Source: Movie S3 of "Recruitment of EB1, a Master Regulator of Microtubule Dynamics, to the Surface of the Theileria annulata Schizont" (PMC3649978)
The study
T. annulata is an intracellular parasite of cattle; its schizont stage lies free in the host cell cytoplasm and depends on host microtubules to be passed on when the cell divides. The authors test whether a parasite protein, p104, can interact with EB1, a host protein found at growing microtubule plus ends.

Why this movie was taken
A 40-amino-acid piece of p104 (residues 554-593), containing an SxIP-type motif (SKIP) like those found in EB1-binding proteins, was fused to GFP, made in E. coli and microinjected into a live TaC12 cell (T. annulata-infected bovine macrophage line). Greyscale shows GFP fluorescence only; no separate parasite, DNA or microtubule marker is shown. Widefield, 60x objective. The arrowhead marks the position of the parasite; the inset (upper right) magnifies the schizont region. The methods give 2 s intervals for 2 min for time-lapse imaging, but this file has only 8 frames, so its timing is uncertain. No clock or scale bar.

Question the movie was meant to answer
Where does this short p104 fragment go in an infected cell, and does its distribution change over time, including around the parasite?

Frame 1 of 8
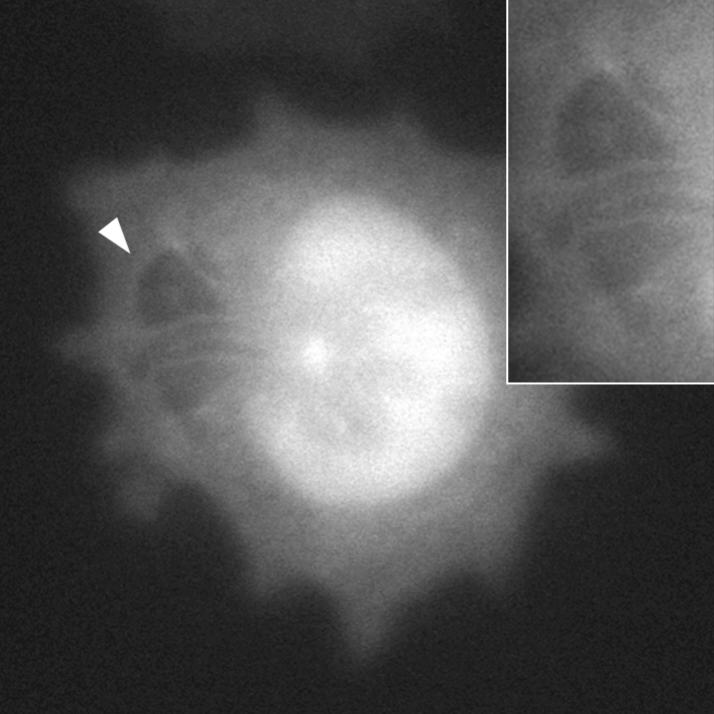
This is a living macrophage sharing its cytoplasm with a *Theileria* schizont, a multinucleate parasite that lies there without a surrounding vacuole, so its surface directly meets host microtubules. Host EB1 normally rides the growing plus ends of those microtubules, and proteins with SxIP motifs reach these ends by binding EB1. The experiment asks whether 40 residues of p104 around SKIP are enough to make GFP do the same, and whether the fragment also collects at the parasite.

The injected protein has already spread through the host, filling the cytoplasm out to the pointed cell margins. It is most concentrated in a large oval that is probably the nucleus; a fusion this small can pass nuclear pores, and basic residues may help retain it, although cell thickness also adds signal in widefield. Beside the nucleus, the arrowed schizont appears to exclude the protein, leaving dim lobes, as expected if its plasma membrane blocks entry. Faint strands run between and along these lobes toward the nucleus; they may be fragment on host microtubules, or just cytoplasm squeezed between lobes. A compact bright focus overlapping the nucleus could be the centrosome, where microtubules converge, or a nuclear body. One frame cannot show whether any of this tracks growing ends.

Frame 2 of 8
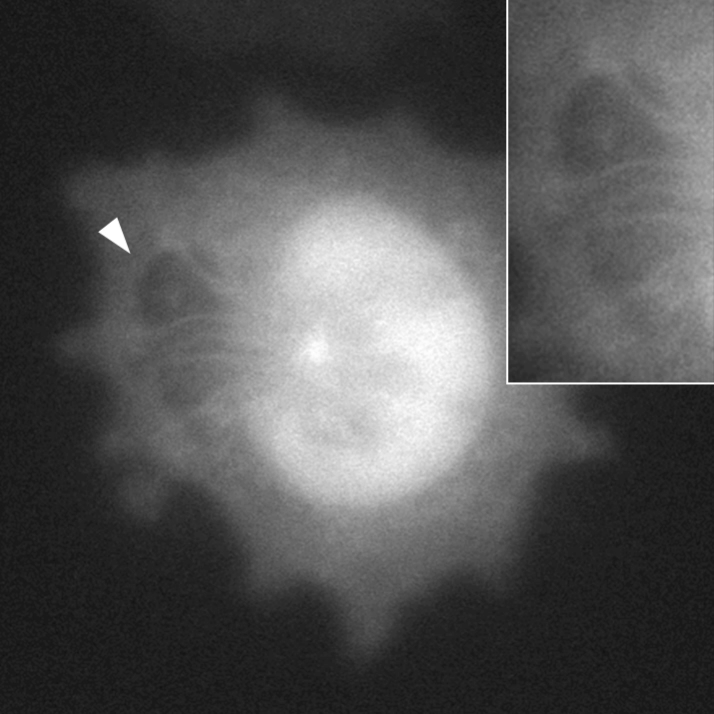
The host cell and its schizont keep the same arrangement, and so does the fragment around the parasite. Three bowed, roughly parallel arcs run between the dim lobes and toward the nucleus on the courses they had before; this region differs from the previous frame little more than plain cytoplasm does, so no strand movement is shown. Long, curved lines of even width that stay in place look more like fragment lying along host microtubules than cytoplasm squeezed between lobes. EB1-dependent tip tracking should instead give short comets that advance, as the specks of a longer p104 piece seem to do in this study's COS-7 movie. None can be followed here, although a comet as faint as these arcs could be lost in the noise.

There is another reading. One arc follows the lower border of the upper lobe and an oblique strand follows its nuclear-facing side, so part of this signal may be fragment on the parasite surface seen edge-on. EB1 has been reported to bind that surface (PMC5566832), which would give the fragment a partner there.

The bright focus persists, and the strands point roughly toward it, compatible with a centrosome. The signal dims by about 5% cell-wide, probably bleaching rather than protein loss.

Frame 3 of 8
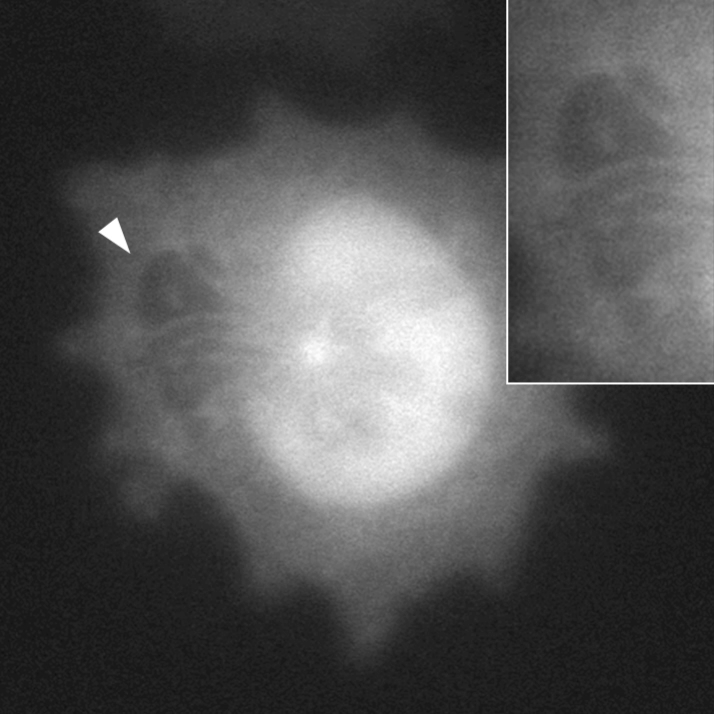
The system did not visibly change: the fragment still marks the same arcs beside the schizont. The arc skirting the lower edge of the upper parasite lobe remains continuous, the arcs beneath it keep their places with only small differences in brightness, and the oblique strand beside the upper lobe is still there. Arcs that last in place over three frames are expected of microtubules carrying fragment along their length and held near the parasite, or of fragment on the parasite surface itself. They are not what single growing ends passing through would look like, unless many ends follow one another along the same tracks. No separate comet can be followed, so plus-end tracking remains unshown.

A small brighter spot inside the upper lobe also persists. It could be host cytoplasm above, below or in a fold of the parasite, so it does not show entry of the protein.

The bright focus stays put, with faint strands still pointing from the parasite toward it, which keeps the centrosome reading plausible without ruling out a nuclear body. The lobes remain dim, so the parasite is still largely excluding the protein, and the nuclear-to-cytoplasmic distribution looks stable.

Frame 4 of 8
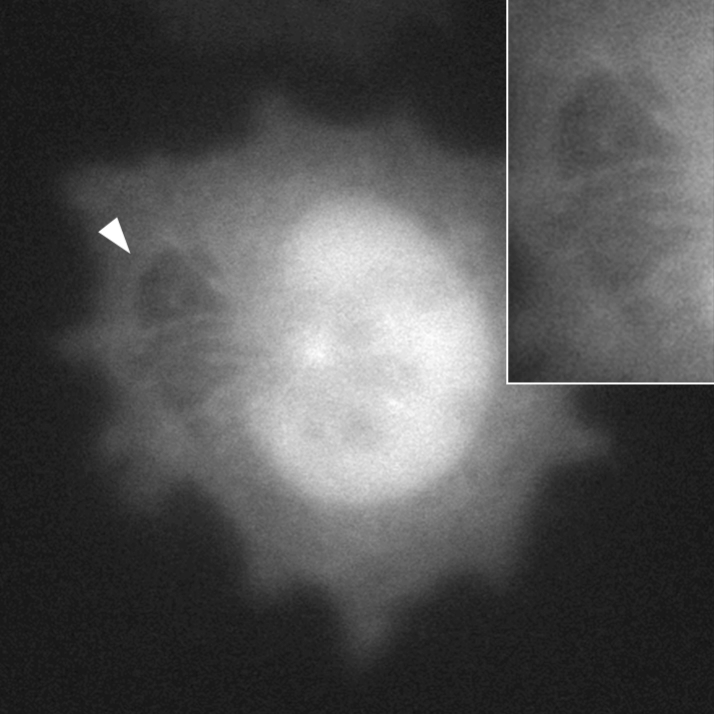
The host cell is beginning to draw in a small rounded protrusion at its margin, just beyond the schizont's lower lobe. The bulb held its length in the first three frames; now its tip has moved inward and the bulb itself is dimmer, while other margins stay put. A local retraction like this would normally come from actomyosin pulling in a bleb or short process, but nothing here reports actin or force.

The strands beside the schizont change modestly in the same interval. The arc along the upper lobe remains one continuous line but is weaker at its nuclear end, and the lowest arc is fainter along its outer half. Local loss of bound fragment, microtubule shrinkage or bending could do this. So could a slight focus change, since the bright focus also loses about a sixth of its contrast. The nuclear dim patches, perhaps nucleoli that exclude the protein, look unchanged, so any defocus is small or depends on depth. No streak can be followed outward, so neither direction nor tip tracking is shown.

The parasite lobes stay dim, so the fragment remains in the host compartment.

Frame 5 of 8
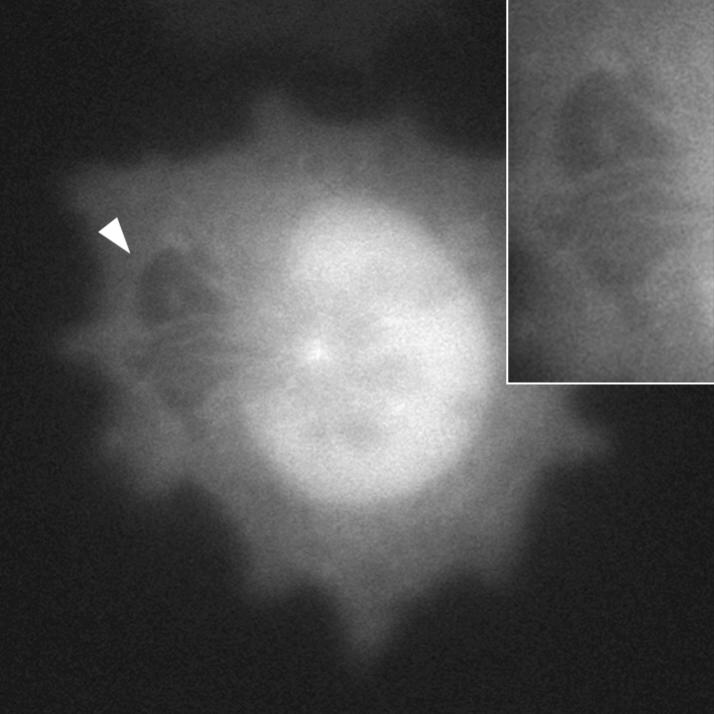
The host cell has drawn in more of the protrusion beyond the schizont, and the cytoplasm at its base has brightened. Protein and cytoplasm returning from the bulb, or a thicker cell edge there, would explain the gain; it need not mean fragment binding at the parasite.

The strands meanwhile keep their layout. The arc bordering the upper lobe and the arcs below it lie where they were, and they converge toward the nuclear edge on the side of the bright focus, which is somewhat tighter again. Convergence like this favours a centrosome with microtubules spreading over and between the schizont's lobes. EB1-GFP in another TaC12 cell from this study shows a similar picture, a bright star-like focus with lines running from it over the parasite, and the schizont is usually oriented toward the host centrosome (PMC5566832). Still, the strands cannot be traced all the way to the focus against the bright nucleus, so a nuclear body is not excluded.

Fragment spread along microtubules, several growing ends on shared tracks, or fragment on the parasite surface could all give these lines; no single tip can be followed outward. The lobes stay dim, so any enrichment is around the parasite, not inside it.

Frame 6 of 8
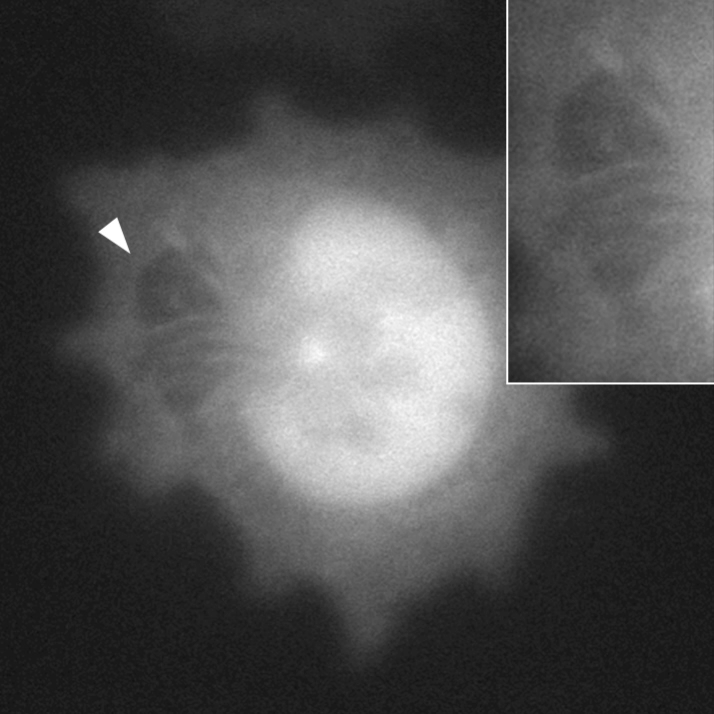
The fragment keeps marking the same routes around the schizont. The bowed strand along the lower border of the upper lobe is still continuous, brighter at its middle, with roughly parallel arcs beneath it and the oblique strand along that lobe's nuclear-facing side. The region as a whole differs from the previous frame barely more than noise would give. One set of lasting microtubules, successive microtubules growing through the same gap, or a labelled parasite surface would all look like this; these frames cannot separate them, and no tip can be followed.

The border arc and the oblique strand mark only parts of the upper lobe's outline, as does a bright patch at its outer end. They could be stretches of surface-bound fragment, but microtubules or thicker cytoplasm pressed against the lobe would also be bright there.

The bright focus holds its position, so the centrosome remains the best reading. The protrusion beyond the lower lobe has hardly shortened further in this step, a pause in its retraction. The lobes still exclude the protein.

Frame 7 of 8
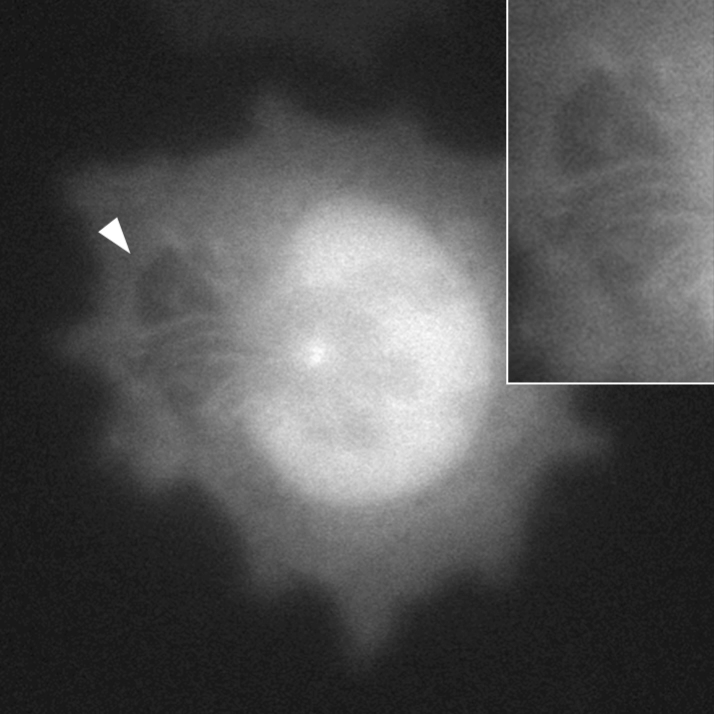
The host's strand system is still the same one, with fine arcs sweeping between the schizont's lobes and converging at the nuclear edge on the side of the bright focus. The focus is at its tightest so far without moving, which fits a compact centrosome coming into slightly better focus. The dim nuclear patches do not soften as it sharpens, so these frames do not show that the two lie at different depths.

The arc below the upper lobe and the oblique strand on its nuclear-facing side keep their routes, with small differences in brightness along them. Such differences could be fragment binding and leaving, microtubule ends passing, or noise. The fragment still appears as long lines, and no tip can be followed outward.

The protrusion beyond the lower lobe shortens a little more and the cytoplasm at its base brightens again, so the host margin is still retracting there. The bright patch at the upper lobe's outer end is somewhat weaker, which gives little support to steady build-up of fragment at the parasite surface there. The lobes remain dim; the small brighter spot in the upper one persists and may be host cytoplasm over or under the parasite.

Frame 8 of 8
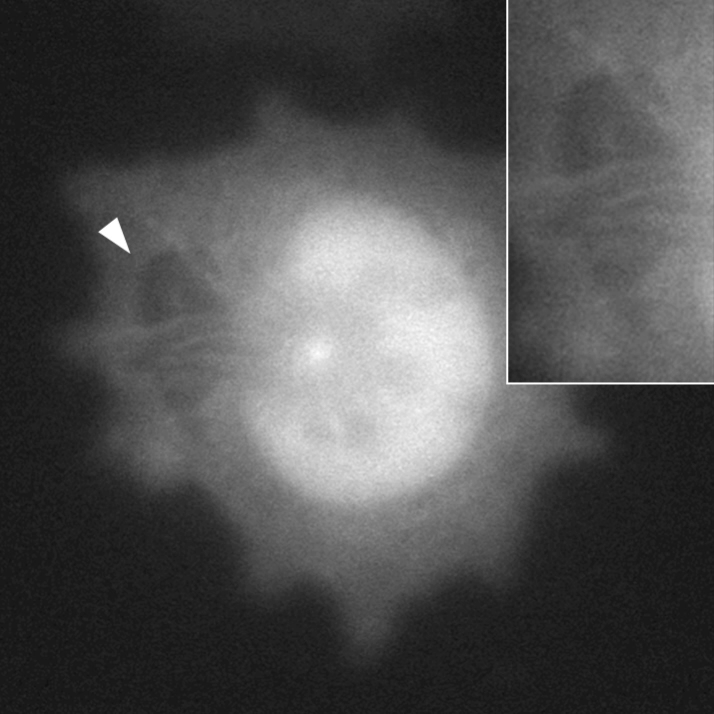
The fragment on the strands beside the schizont is partly redistributed, while the routes themselves remain. The arc bordering the upper lobe is still there but fainter on its nuclear half, and the arc beneath it has a brighter, straighter-looking stretch; the change is modest but clearer than in most earlier steps. Microtubules bending or turning over, fragment binding at growing ends or along their sides, or a small focus shift could do this. The focus is slightly broader while the dim nuclear patches are unchanged, which does not settle its depth.

The protrusion at the host margin beyond the schizont has now been almost absorbed and the cytoplasm at its base is brighter still. That is the clearest movement in the movie, and it is the host edge, not the parasite, that moves.

Across the eight frames, the fragment stays in the host nucleus and cytoplasm and remains largely excluded from the parasite. Arcs beside the schizont persist throughout with small, gradual changes. That fits fragment on host microtubules or on parts of the parasite surface, possibly through EB1, but no tip can be followed from frame to frame, so plus-end tracking and EB1 dependence need denser sampling, an EB1 marker and a SKIP mutant.

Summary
In this infected macrophage, the schizont lies free in the cytoplasm beside the nucleus, among host microtubules whose growing ends normally carry EB1. By frame 1 the injected p104 fragment has already filled the cytoplasm and a bright oval, probably the nucleus. The parasite stays dim in all eight frames, probably because its membrane keeps the protein out.

Fine strands cross the schizont region and are probably fragment on host microtubules, though some may be parasite surface seen edge-on. At least three arcs keep their routes through all eight frames. Most steps between frames change them barely more than noise; modest changes in brightness along the arcs appear at frames 4 and 8. The strands converge toward a bright focus, probably the centrosome. A small rounded protrusion of the host margin beyond the lower lobe is steady in frames 1-3, then retracts in frames 4-8, while the cytoplasm at its base brightens. At the stated 2 s intervals, eight frames would span about 14 s, but the file's real timing is unknown.

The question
The movie answers this partly. The fragment goes to the host nucleus and cytoplasm, to filaments and to a focus near or over the nucleus. It is largely excluded from the parasite (all frames). The broad distribution is stable apart from about 11% dimming, probably bleaching. The arcs around the schizont are largely stable too, with slow, small changes, unlike the shifting specks in this study's COS-7 movie of a longer p104 piece. Bright lines border parts of the upper lobe throughout but do not close into a rim, so surface labelling is possible, not shown. No comet can be followed, and one as faint as the arcs could be missed, so plus-end tracking and EB1 dependence remain unshown.

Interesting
1. The fragment concentrates in the probable nucleus (all frames). EB1-GFP in another TaC12 cell from this study leaves the probable nucleus dimmer than the cytoplasm, so EB1 binding is an unlikely cause. Basic residues, or binding inside, could retain it; cell thickness may add signal. Accumulation is fairly likely, its cause unknown. Test with injected GFP alone, a DNA stain and confocal sections.

2. The bright focus holds its position in every frame with strands converging on its side of the nucleus. It could be the centrosome, where the fragment may bind EB1 or meet many young microtubule ends; EB1-GFP shows a similar focus beside the schizont, which is usually oriented toward the host centrosome (PMC5566832). I am moderately confident; a nuclear body remains possible. Test with a pericentrin or γ-tubulin marker, a SKIP mutant and nocodazole washout.

3. Strands use the gap between the schizont lobes, and the upper lobe contains a small brighter spot, in all frames. Host cytoplasm and microtubules may pass through folds in the parasite, increasing contact, or fragment may label its surface. EB1 has been reported to bind that surface (PMC5566832). Confidence is low, because widefield cannot separate through, over and on. Test with a parasite membrane marker, labelled tubulin and electron tomography.

